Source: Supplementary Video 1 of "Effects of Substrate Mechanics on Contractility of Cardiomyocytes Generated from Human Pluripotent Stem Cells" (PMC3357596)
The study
The authors grow heart muscle cells on polyacrylamide gels of different stiffness (4.4-99.7 kPa) and use traction force microscopy to test how substrate stiffness relates to the mechanical output of the cells. Cells come from newborn rats or are made from human pluripotent stem cells (H9 embryonic or 19-9-11 induced).

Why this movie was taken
It is an example of the raw recordings used for the force measurements. Transmitted light (grey) shows the cell; green spots are 0.72 µm fluorescent beads fixed in a thin layer at the top of the fibronectin-coated gel. Single merged panel, confocal, 20x objective, 37°C, about 24 h after seeding. The usual rate for untreated cells was 3.75 frames per second for 5 s, which fits the 19 frames here. Cell source, gel stiffness and drug treatment are not given for this file; the length of the white scale bar is not stated.

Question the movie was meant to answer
Does the cell change shape or position during the recording, and do the beads beneath and around it move, and if so where and when?

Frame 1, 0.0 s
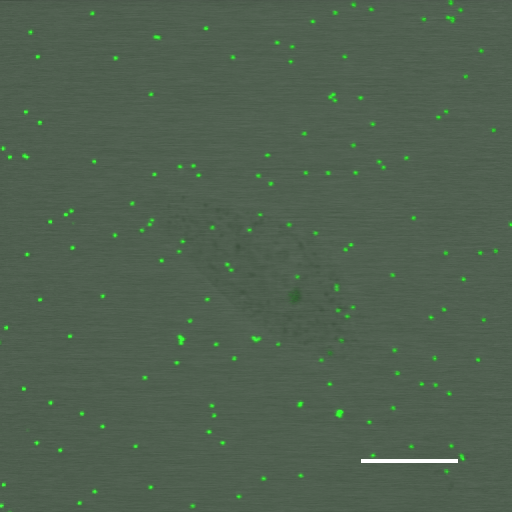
A single heart muscle cell is gripping an elastic gel, so any pull it makes on its surroundings should appear as bead movement. In cardiomyocytes generally, an action potential lets calcium in, the sarcoplasmic reticulum releases more, and calcium binding to troponin lets myosin pull on actin. The sarcomeres shorten, and the force passes through costameres and integrin adhesions to the fibronectin coating. When calcium is pumped away, the cell relaxes and the gel springs back. A softer gel moves farther for the same force, so bead displacement becomes traction only once stiffness is known, and here it is not given.

This cell is well spread and isolated, with no neighbour in view to pace or pull it. Its body is elongated along one diagonal, with a granular interior and one long, fairly straight flank, a shape that would probably direct shortening along the long axis. Sarcomeres cannot be resolved in this faint transmitted-light image. Beads lie under the cell, close to its margins and far out in the gel, where distant ones can serve as a reference for drift. One frame cannot show whether the cell is resting or mid-contraction, or whether it beats at all. The test is whether beads near its ends move inward and return.

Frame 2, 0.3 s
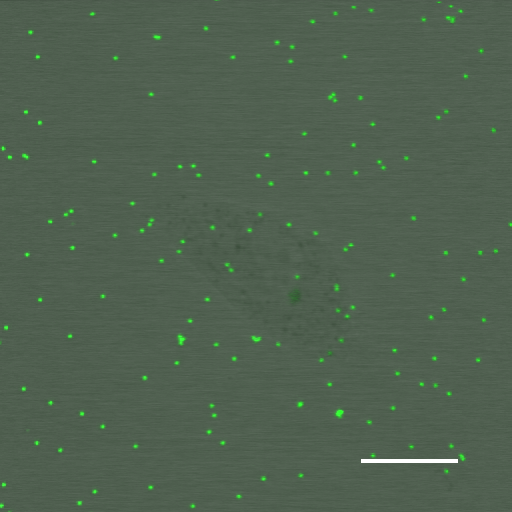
The cell is holding a steady mechanical state, most likely the relaxed interval between beats. The beads beneath it and those just off both ends of its long axis keep their positions to within about a pixel, no more than distant beads do, and its granular body shows no clear shortening. The gel therefore carries no measurable change in load. In resting cardiomyocytes, calcium is kept low by SERCA and the sodium-calcium exchanger, so tropomyosin blocks most myosin binding to actin. Any constant tension the cell holds through its adhesions would be invisible here, because only changes in pull move the beads.

Two frames cannot separate a pause from a cell that does not beat, and a sustained contraction would also look still. A twitch lasts a few tenths of a second, so a brief one could partly fall between samples. Beads at the extreme upper edge do shift, but probably from scan-start distortion, since beads nearer the cell stay put.

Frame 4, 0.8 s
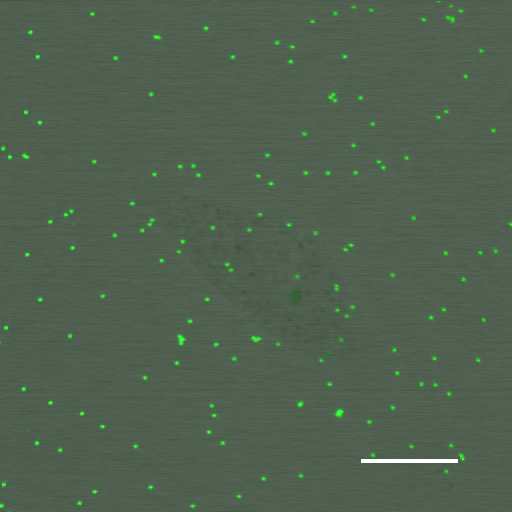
The cell stays mechanically quiet through 0.5 s and then, at 0.8 s, shows the first trace of a pull. Most beads under and just beyond its lower-right end have crept inward by roughly a tenth of a bead's width, with the clearest ones moving somewhat more, while beads at the upper-left end and most distant ones hold still. Its granules and straight flank show no clear shortening yet.

The creep is small, but it is shared by neighbouring beads, points along the cell's long axis and is absent from the earlier samples, so it probably marks the start of a contraction and not drift. In cardiomyocytes, such early tension would come from the first calcium-bound troponin freeing actin for myosin. Seeing it at one end first need not mean that end leads: if the frame is scanned from the top, the lower end is recorded slightly later. A one-off local tug is still possible; a true beat should next draw both ends inward.

Before this, the cell made no detectable change in pull for at least 0.5 s, which fits a resting interval.

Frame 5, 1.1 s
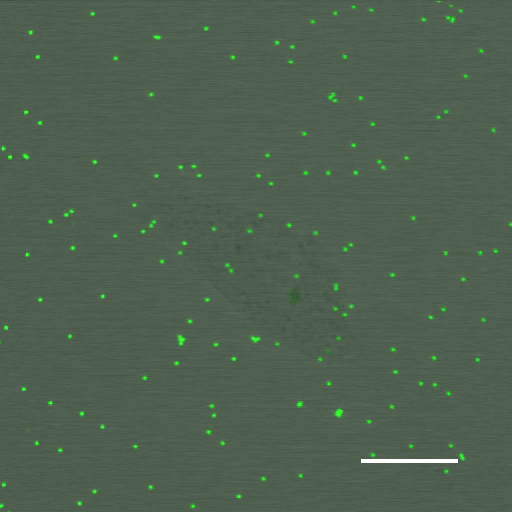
The cell is now clearly beating: its sarcomeres are shortening and pulling both ends of the body toward the middle. Beads near the upper-left end move down and inward by roughly two-thirds of a bead's width, while those under and just beyond the lower-right end move up and inward by as much as a full width, all along the long axis. Granules at the cell's ends shift the same way. Beads under the middle and beside the straight flank move much less, and the displacement fades to almost nothing far out, so this is cell traction and not stage drift.

The faint inward creep at the lower-right end at 0.8 s was therefore the onset of this beat. The opposed pattern fits myofibrils aligned mainly along the long axis, transmitting force through end adhesions; paced human stem-cell cardiomyocytes on patterned gels likewise deform the substrate most at and around their ends [PMC5884520]. Calcium release is the probable trigger, though it is not imaged. The earlier stillness was rest, and the non-beating alternative can be dropped. Whether this sample catches the rise, peak or early fall is unclear, particularly because line scanning records the two ends at slightly different moments.

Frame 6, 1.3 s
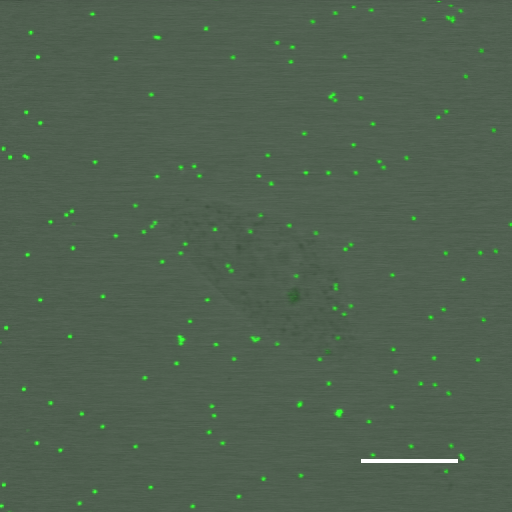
The cell is still contracting, so myosin is putting more tension on the gel than at 1.1 s. Beads around the upper-left end move further inward and down, making their total displacement about 45% larger, while most of those under the lower-right end creep inward and up by a smaller amount. Beads beyond the lower-right end have almost stopped, and distant ones stay in place. Because the gel acts as a spring, beads that are displaced farther mean greater traction. The earlier sample therefore caught the rise of the beat, which settles that question.

The new step is smaller than the first, so shortening is probably slowing toward its peak, as sarcomeres work against a load that grows with gel stretch and calcium is cleared. That balance is a guess, since neither calcium nor sarcomere length is visible, and the true peak could fall between samples. Beads under the central body shift only slightly toward each other, placing the mechanical balance point between the two ends. No recoil has appeared yet.

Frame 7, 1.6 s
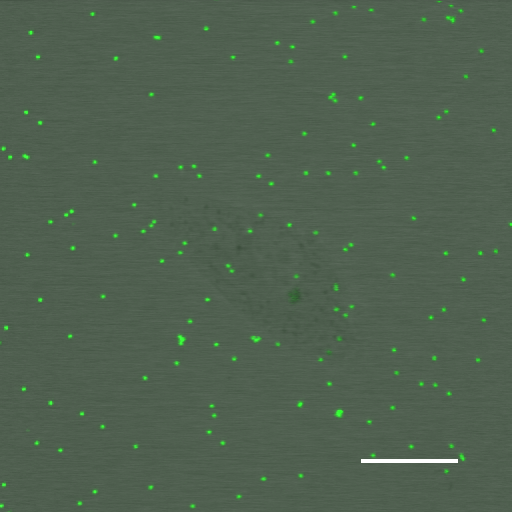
The cell has begun to relax, letting the stretched gel pull its ends back outward. Beads near the upper-left end move up and away, and those under and beyond the lower-right end move down and away, reversing the inward pull along the same axis. Each end gives back between a third and a half of its displacement. Beads under the middle of the body have not yet turned back, keeping their small inward shift, and distant ones hold still, so this is traction falling rather than drift.

Of the frames sampled, 1.3 s is therefore closest to peak force, though the true maximum could lie to either side of it. More than half of the inward displacement remains at the ends, so the cell still holds much of its beat tension.

Calcium is probably being returned to the sarcoplasmic reticulum by SERCA and exported by the sodium-calcium exchanger, so fewer cross-bridges form while attached ones let go. The elastic gel then helps re-lengthen the sarcomeres. The matching return at both ends suggests the adhesions are holding through the beat instead of slipping.

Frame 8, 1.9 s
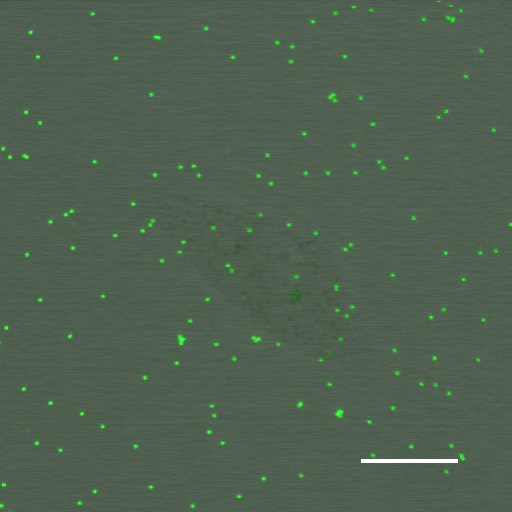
The cell keeps relaxing, its myosin releasing more of the beat tension as the gel draws both ends outward. Beads around the upper-left end move further up and away, and those under the lower-right end move down and away, leaving only about a fifth to a quarter of their peak displacement. Granules near the upper-left end shift outward with the beads, so the cell body is re-lengthening along with its substrate. Three beads beneath the middle of the body lag: they still hold about two-thirds of their small inward shift. The central stretch is therefore letting go later than the ends, perhaps because its sarcomeres relax later, though the displacements there are small and the cause is a guess.

At the upper-left end this step is about as large as the last, and at the lower-right it is somewhat smaller. Relaxation is therefore spread over at least two sampling intervals, whereas most of the inward pull arrived within one. Polyacrylamide is nearly elastic and recoils with little delay, so the cell probably sets this slower pace through calcium removal and cross-bridge detachment. Whether tension is back at its resting level is not yet clear; beads that stop moving in the next sample would suggest it is.

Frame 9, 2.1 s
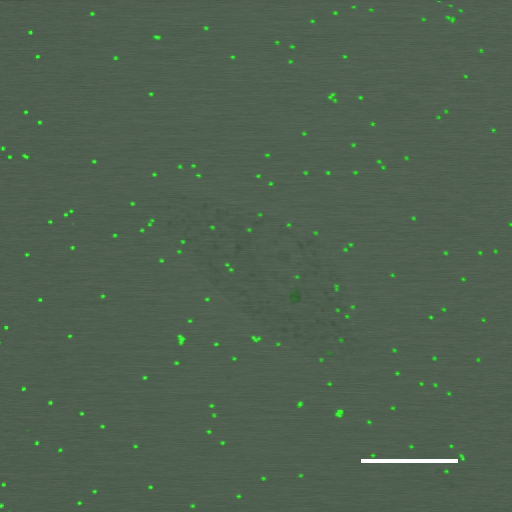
The cell is in the tail of relaxation, and its middle now catches up with its ends. The beads beneath the central body, which had held most of their inward shift at 1.9 s, return almost completely. Those near the upper-left end drift the last fraction of a bead's width up and away, and those under the lower-right end move less still, down and away. The opposite directions at the two ends, with distant beads nearly still, mark residual traction release and not drift.

At the ends the step is smaller than the last, leaving only about 7% of peak displacement, so recoil there is slowing as the cell nears its resting length. As calcium falls, fewer cross-bridges probably remain to let go, and the less stretched gel has less force to re-lengthen the sarcomeres. Because some movement continues, the sample at 1.9 s was not yet fully relaxed. Beads that hold still from here would mark the return to rest.

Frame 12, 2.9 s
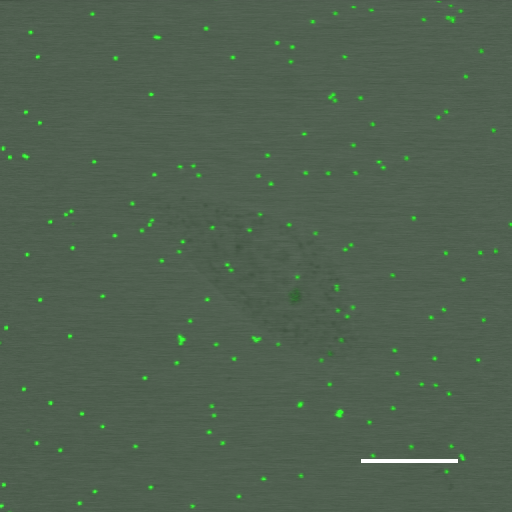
The cell is back at rest between beats, its myosin no longer changing the load on the gel. Over three more samples the beads under both ends lose the last few percent of their displacement, nearly all of it by 2.4 s, and then stay as steady as distant ones. The granules and straight flank show no renewed shortening.

The 2.1 s sample was therefore essentially the end of the twitch. The fall from near peak took roughly 0.8 s, against about half a second for the rise. Calcium is probably low again, with tropomyosin blocking most cross-bridges while the sarcoplasmic reticulum is reloaded.

No second beat has started about 2.1 s after the first trace of this one at 0.8 s, so a regular rhythm would have to be slower than roughly 28 per minute.

One beat cannot show whether the rhythm is regular.

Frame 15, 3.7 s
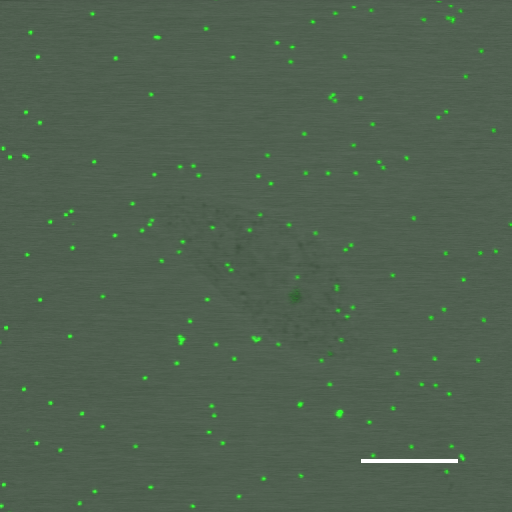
The cell stays in its resting interval, holding a steady load on the gel with no new twitch. Through three more samples, beads under and beyond both ends of the long axis keep their positions as steadily as distant ones, and its granules show no shortening. No outward bias remains, so relaxation is complete to within what the beads can resolve. This stable position gives a baseline for measuring the beat's traction, though any constant resting tension remains hidden.

Calcium is probably low, and the sarcoplasmic reticulum has probably had time to reload. The missing step is therefore more likely a new action potential than mechanical recovery, but neither voltage nor calcium is imaged. With no second beat about 2.9 s after the first trace of this one, any regular rhythm would have to be slower than roughly 21 per minute.

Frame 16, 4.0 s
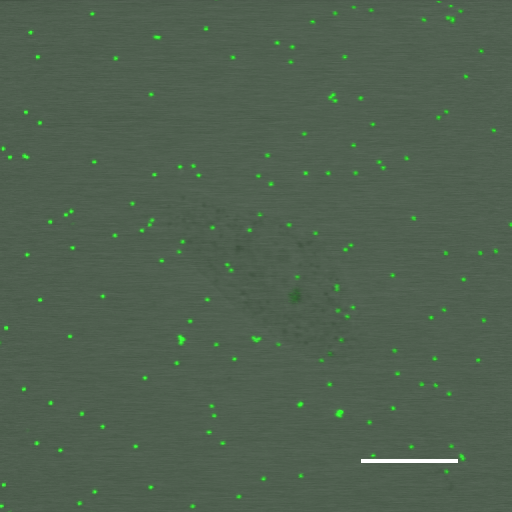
The cell remains at rest, with no new pull on the gel. Beads under and beyond both ends of its long axis stay where they were at 3.7 s, without even the faint inward creep that opened the beat at 0.8 s, and its granules do not shift. The gel is therefore neither being loaded nor still recoiling, which further supports complete relaxation by 2.9 s.

The pause has now lasted about 3.2 s since the beat's first trace, so a regular rhythm would have to be slower than roughly 19 per minute. Slow spontaneous pacing, irregular firing and a single isolated beat all remain possible. The membrane has probably not reached threshold again, but voltage is not recorded.

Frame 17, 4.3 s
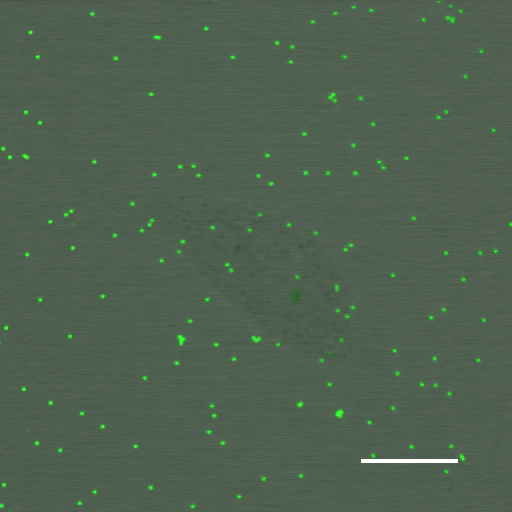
The cell is still at rest, leaving the gel's load unchanged. Beads under and beyond both ends of its long axis stay where they were at 4.0 s, as steadily as distant ones, and its granules show no shortening.

The pause is unlikely to hide a missed beat. This cell's one twitch moved beads over about 1.3 s, several sampling intervals, so a similar twitch could not slip between frames. Even a contraction a tenth as strong should have shown as a shared inward shift of the end beads; a much weaker one could still go unseen.

With about 3.5 s since the beat's first trace, a regular rhythm would have to be slower than roughly 17 per minute. The cell is probably still waiting for its membrane to reach threshold, but a single isolated beat fits equally well.

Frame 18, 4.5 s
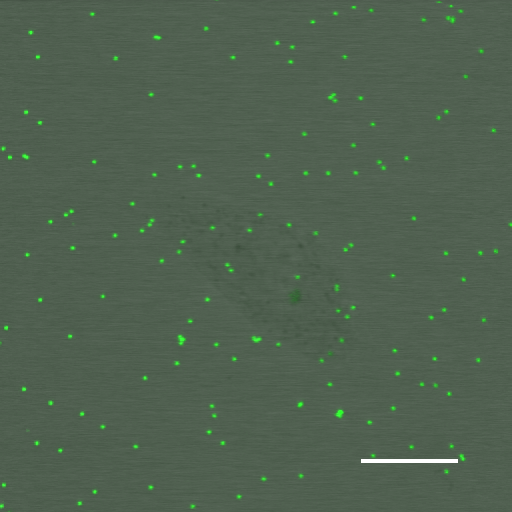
The cell remains at rest, and no second twitch has begun. Beads under and beyond both ends of its long axis stay where they were at 4.3 s, as steadily as distant ones, and its granules and straight flank show no shortening.

The beads have now held this resting position for about 1.6 s, since 2.9 s, with no slow inward creep. The cell is therefore not building tension gradually ahead of another beat, at least within what the beads can resolve. That fits how cardiomyocytes usually work: the action potential is all-or-none, and force stays low until one triggers calcium release, after which it is graded by calcium and sarcomere length. Neither voltage nor calcium is recorded, so the reason for the long pause remains a guess.

About 3.7 s after the beat's first trace, any regular rhythm would have to be slower than roughly 16 per minute.

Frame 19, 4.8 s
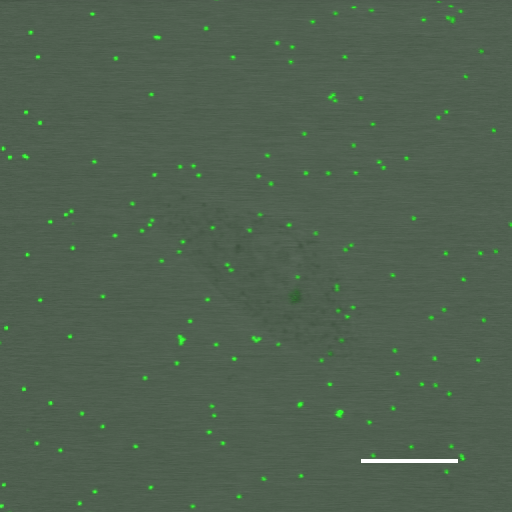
The cell ends the recording at rest, with its pull on the gel unchanged. Beads under and beyond both ends of its long axis stay where they were at 4.5 s, as steadily as distant ones, and its granules do not shift.

Across the recording the cell therefore made one twitch, first traceable at 0.8 s, drawing both ends clearly inward by 1.1 s, pulling hardest near 1.3 s and almost fully relaxing by 2.1 s, without crawling or lastingly changing shape. The beads' return to their starting positions suggests its adhesions held, and the roughly 2.7 s of stillness since then gives a resting reference for measuring the beat's traction. Any regular rhythm would have to be slower than roughly 15 per minute; slow pacing, irregular firing and an isolated beat remain indistinguishable.

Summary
A cardiomyocyte turns an electrical signal into force. In cardiomyocytes generally, an action potential raises calcium, myosin pulls on actin, and adhesions pass the pull to the substrate, which springs back when calcium is removed. Here only the mechanical end of that chain is visible. The cell, isolated in the field, rested from 0.0 to 0.5 s with the beads steady. At 0.8 s beads at its lower-right end crept inward, the first trace of a single twitch, and by 1.1 s both ends of its long axis were drawn toward the middle. Traction was highest, among the sampled frames, at 1.3 s. Relaxation was under way at both ends by 1.6 s, later beneath the middle of the body, and about 93% complete at the ends by 2.1 s, with nothing measurable left by 2.9 s. The cell then stayed still until 4.8 s. Its beads returned to their starting positions, so the adhesions probably held and the gel behaved elastically. Any regular rhythm would be slower than roughly 15 beats per minute.

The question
The movie answers this clearly for movement and timing. The cell shortened briefly but did not crawl or lastingly change shape. Comparing 0.0 and 1.1 s, beads under and just beyond the upper-left end moved down and inward, typically by about two-thirds of a bead's imaged width, while those at the lower-right end moved up and inward by as much as a full width. Beads under the middle moved much less, those beside the straight flank little, and distant ones hardly at all. By 1.3 s displacement had grown by about 45% at the upper-left end and about 15% at the lower-right, with the largest shifts slightly over one bead width; part of that difference may come from the two ends being scanned at slightly different moments. The 1.6-2.1 s frames show the return, and 4.0 and 4.8 s the unchanged rest. Absolute force and constant resting tension remain unknown, because stiffness and a cell-free reference are missing.

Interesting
First, two beads just outside the visible upper-left end moved about as far as any beneath that end, while others at similar distances moved only about a third as far. A thin, nearly invisible part of the cell may anchor there. I am moderately unsure, since gel also carries strain outward. Membrane dye and paxillin or vinculin imaging would test it.

Second, the twitch lasted about 1.3 s, and its fall was slower than its rise. Slow calcium removal, perhaps from immature sarcoplasmic reticulum, could explain this. The duration is fairly secure at this sampling, but the cause is a guess. Faster recording with a calcium indicator would test it. SERCA inhibition alone would be hard to read, because in human stem-cell cardiomyocytes it also empties the store and shrinks the calcium transient [PMC3069979].

Third, traction acted almost entirely along the long axis, which suggests aligned myofibrils. The direction is clear and the alignment is probable. Staining α-actinin in the same cell and comparing it with the traction map would show whether they match.

Fourth, at 1.9 s the ends had given back about four-fifths of their displacement, but three beads beneath the middle still held about two-thirds of theirs. The central sarcomeres may relax later. The delay is measurable, but it rests on few beads and small shifts; denser beads and line-scan calcium imaging along the cell would test it.

